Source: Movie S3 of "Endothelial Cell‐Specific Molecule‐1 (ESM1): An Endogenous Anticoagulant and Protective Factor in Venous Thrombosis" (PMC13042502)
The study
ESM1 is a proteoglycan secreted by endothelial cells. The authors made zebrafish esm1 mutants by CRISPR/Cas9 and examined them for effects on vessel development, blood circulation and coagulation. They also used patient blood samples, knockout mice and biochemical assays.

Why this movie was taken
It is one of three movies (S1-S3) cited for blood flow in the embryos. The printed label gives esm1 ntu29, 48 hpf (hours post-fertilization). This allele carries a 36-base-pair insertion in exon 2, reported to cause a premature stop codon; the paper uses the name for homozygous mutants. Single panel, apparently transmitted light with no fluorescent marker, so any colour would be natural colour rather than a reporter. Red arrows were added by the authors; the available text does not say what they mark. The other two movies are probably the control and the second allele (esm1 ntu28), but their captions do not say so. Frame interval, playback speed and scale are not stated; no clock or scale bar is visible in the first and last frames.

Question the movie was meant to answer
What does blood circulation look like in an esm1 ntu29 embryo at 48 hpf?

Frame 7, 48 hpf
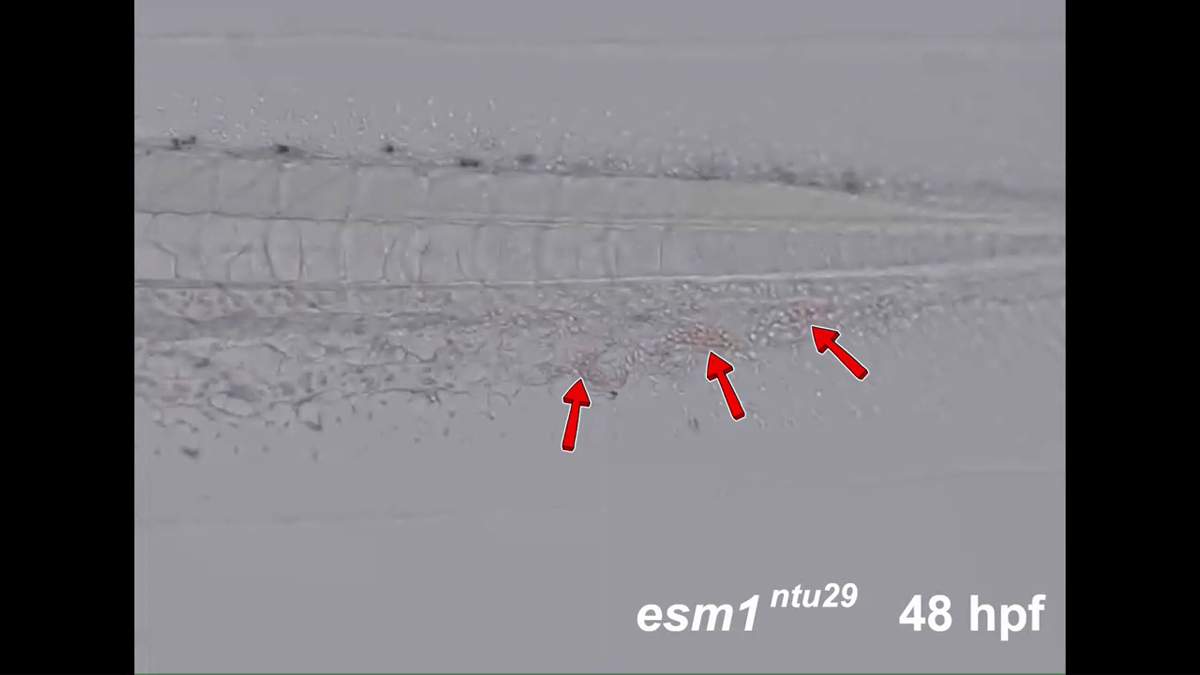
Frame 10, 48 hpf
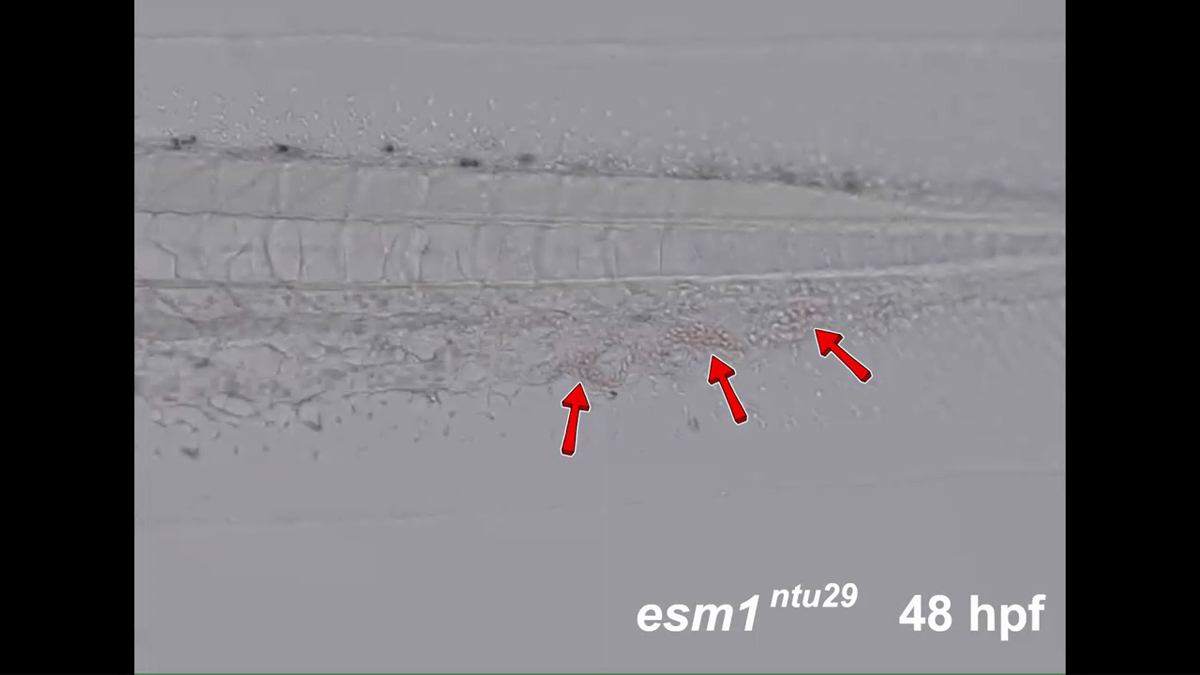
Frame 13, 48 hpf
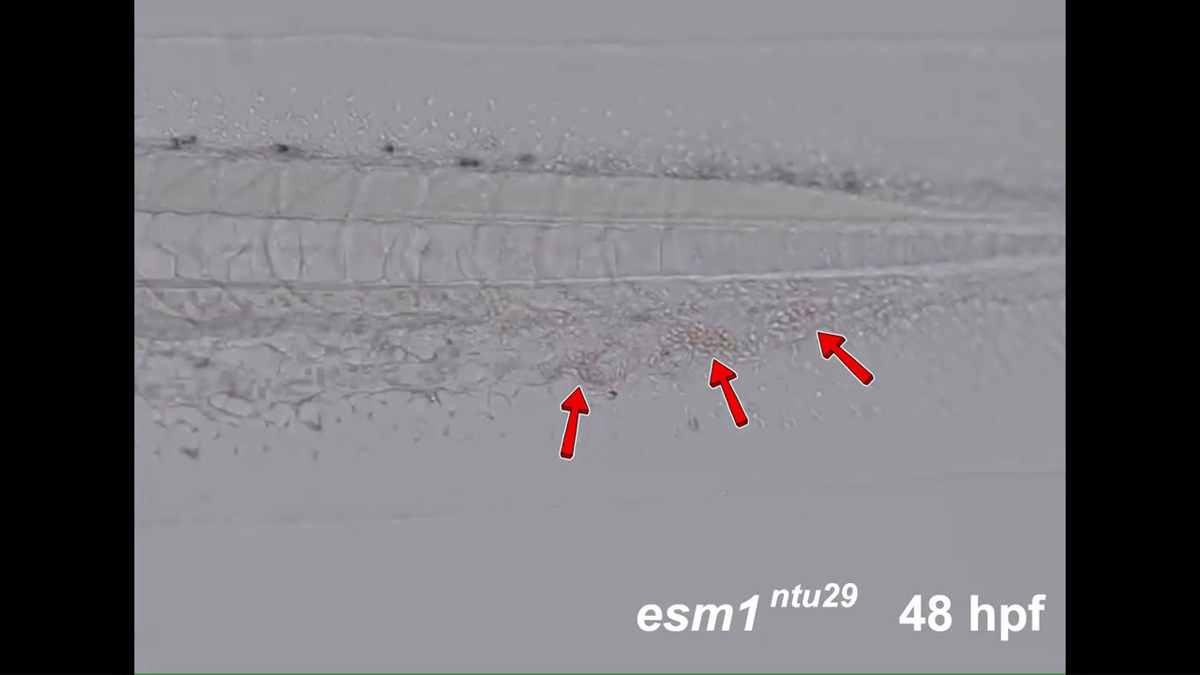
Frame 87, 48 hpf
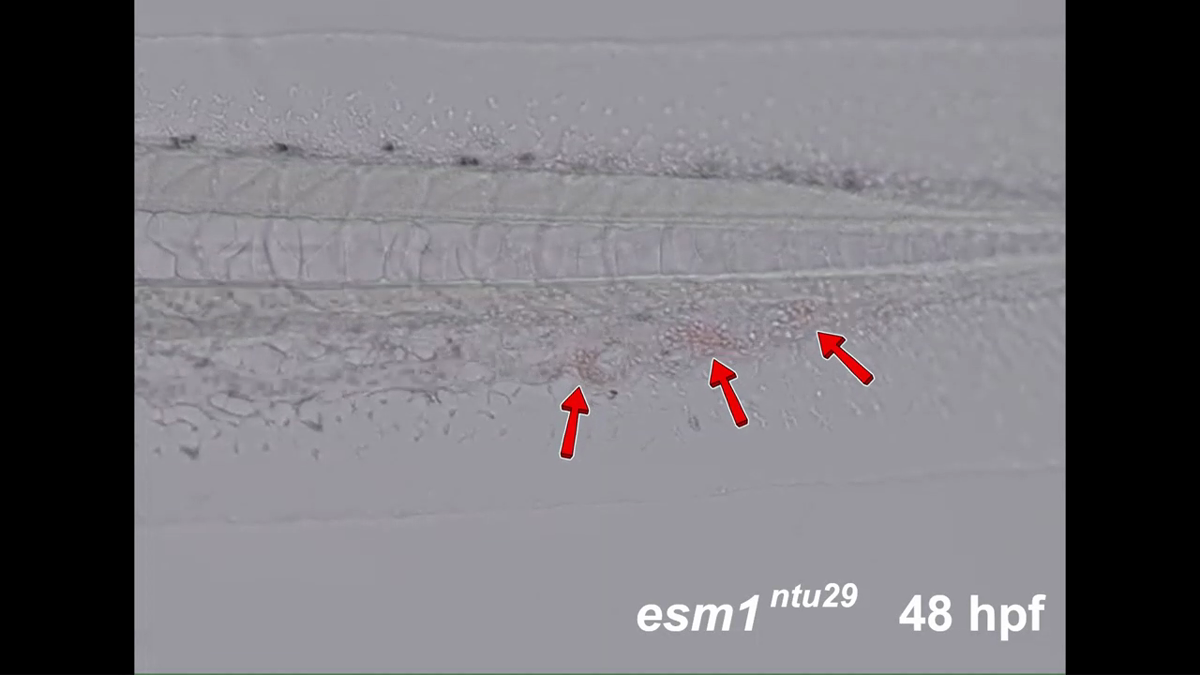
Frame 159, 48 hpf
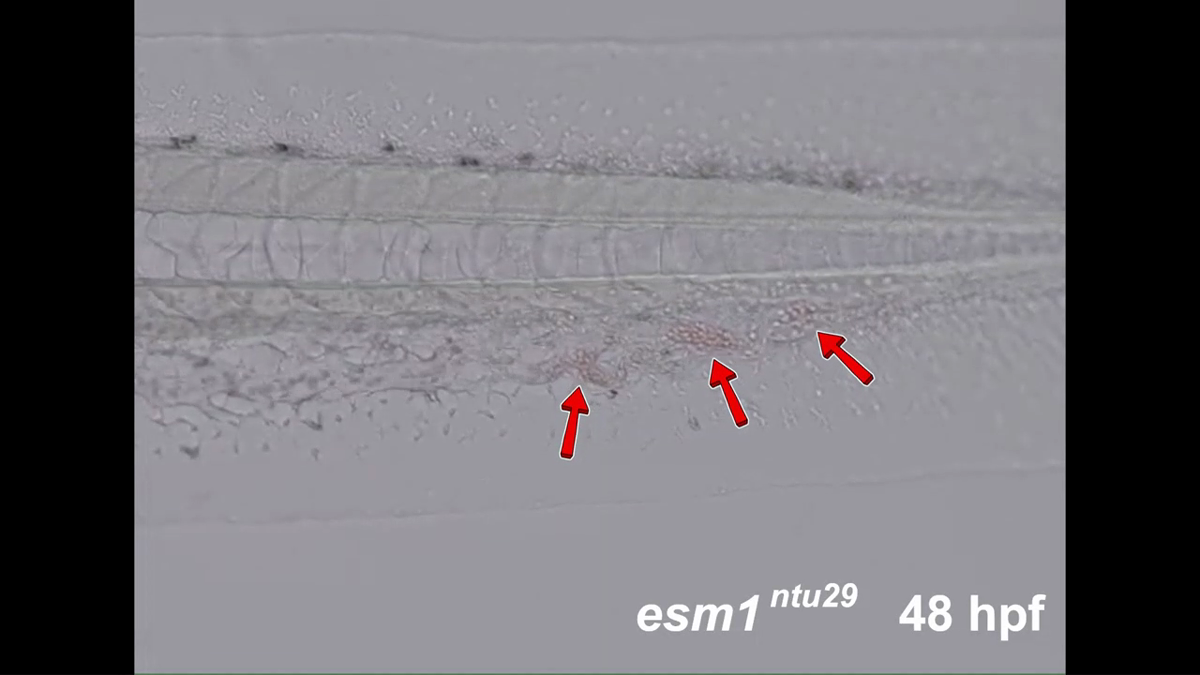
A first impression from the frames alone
Red cells stay stalled at three sites beside a working artery-to-vein circuit. Seen: three haemoglobin-tinted groups keep their position and outline while untinted-looking cells stream tailward in the caudal artery and trunkward in the ventral vein, and no group visibly drains, grows or merges. Inference: the stasis is local and is not explained by a failed pump or lack of supply. The cells could be clots on a wall, cells in unswept plexus pockets, or, less likely, leaked blood. The authors marked these sites, so the presence of the groups is expected; their lasting hold beside open flow is the informative part. One embryo cannot tie this to esm1.

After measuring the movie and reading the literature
Red-cell plugs sit beside flowing tail blood
In this esm1-mutant zebrafish tail, three of three marked clumps of red blood cells stay put for the whole short movie while blood keeps running past them; the one embryo of the other mutant allele shows the same and the one control does not, which fits the clotting the paper already reports.

The tail of this esm1 ntu29 embryo contains three clumps of red cells, and three of three do not go with the flow. After removing drift, each clump ends within a pixel of where it began, and its cell pattern is still recognisable 400 frames later (correlation 0.56-0.79, against 0.86-0.89 for static tissue and about 0.4 in vessels). A variance map shows an unbroken circuit from artery through tail loop to ventral vein, touching all three, and kymographs show opposite arterial and venous streaks next to flat bands in the clumps. The observation is right.

What cannot be tested here comes next: nothing marks fibrin, thrombocytes or vessel walls, so 'clot' is inferred, and one embryo per genotype cannot tie it to esm1.

The other movies agree. In the ntu28 embryo two of two arrowed masses stay still, while an unmarked third group creeps 22 pixels trunkward as a compact body; the same tracker gives zero for the masses and for tissue. Motion in the channel ahead quietens as it arrives and partly returns later, while a parallel channel, the artery and the main vein show no such trend. The control has no such groups: red patches cover 0.04% of its plexus against 7-11% in mutants, although its moving blood is not less tinted.

Some measurements cut the other way. One group of six moves. The middle ntu29 clump alters shape somewhat, and my area measure could not settle whether it gains or loses cells. It also rocks every 15.2 frames. I first read this as the heartbeat, but a matching flow rhythm appeared in only one of six vessel segments, so its source is open.

The reader's inference is partly supported. Complete pump failure is excluded for this interval, and the paper finds heart rate unchanged. But 'not lack of supply' goes too far: mutant flow velocity is less than half of control (Fig. 5C), so sluggish flow may help cells settle.

The source paper already draws the main conclusion: red cells aggregate in the caudal vein, with occlusion, slower flow and a normal heartbeat, and thrombotic events in about 70-75% of mutants against 13% of controls, reduced by esm1 mRNA. It does not describe persistence beside flow or creep. The nearest other paper, on smarca5 mutants, shows red-cell clots in the same plexus at the same age that migrate or break off before lodging.

Verdict: a real view of the paper's own phenotype, with one small dynamic detail to count in more embryos.

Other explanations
1) Loose red cells parked in poorly perfused, remodelling plexus pockets, without clotting (about 25%). For: the paper reports mutant flow velocity less than half of control (Fig. 5C), so low shear is available and the first reader's 'not lack of supply' is too strong; plexus structure in these mutants is not quantified in Fig. 4. Against: compact creeping S2 group, 0 groups in the one control, mRNA rescue in the paper.
2) Leaked blood outside vessels (about 3%). Against: position on channels; creep along a channel (1 group). The rocking is only weak evidence here, because its source is unconfirmed.
3) Imaging artefact (about 2%). Colour blocks jump with compression, but luminance texture persists independently while neighbouring vessels decorrelate in the same frames. For the rocking only, a codec or playback cycle near 15 frames is less well excluded: near-15-frame peaks also occur in arteries of S1 (14.9) and S2 (15.1), though fin in S3 is still.
4) Pump failure or total arrest: excluded for the period filmed by continuing flow.

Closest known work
PMC13042502 (source, opened): same embryos and same conclusion of red-cell aggregation with a beating heart; differs only in not describing group-level dynamics.
PMC8594921 (opened; smarca5 mutant zebrafish), nearest other paper: red-cell clots inside caudal vein plexus vessels at 2 dpf; clumps 'migrate or break off under blood flow' and later lodge; argatroban, not heparin, partly prevents them. Same site, stage and behaviour, including movement; differs in gene and in being largely red-cell-autonomous. Left as new: only that one group in one esm1 embryo does this.
PMC7653363 (passages read; slc39a5): red cells accumulate in the plexus with normal heart rate, from impaired plexus angiogenesis; accumulation need not mean clotting.
PMC5054008 (term search in the paper, no match): gave no support for normal stagnant pockets.
PMC12298986 (title and abstract only): phenylhydrazine model with caudal red-cell aggregation.

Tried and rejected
Heartbeat as the source of the rocking: tested by flow rhythm; 15.4-frame rhythm in tail loop only, not in 2 artery or 3 vein segments, and the fin control gave a comparable peak at another period, so unconfirmed. Colour centroid of the creeping group: 37 px, replaced by brightness tracking, 22 px. Automated flow speed: zero lock in S3, weak in S1. Pulse from artery frame differences: dominated by playback and compression cadence. Static-texture area as growth/drain measure: fluctuated without trend, inconclusive. Tint alone as proof of stasis: rejected because colour is block-compressed.

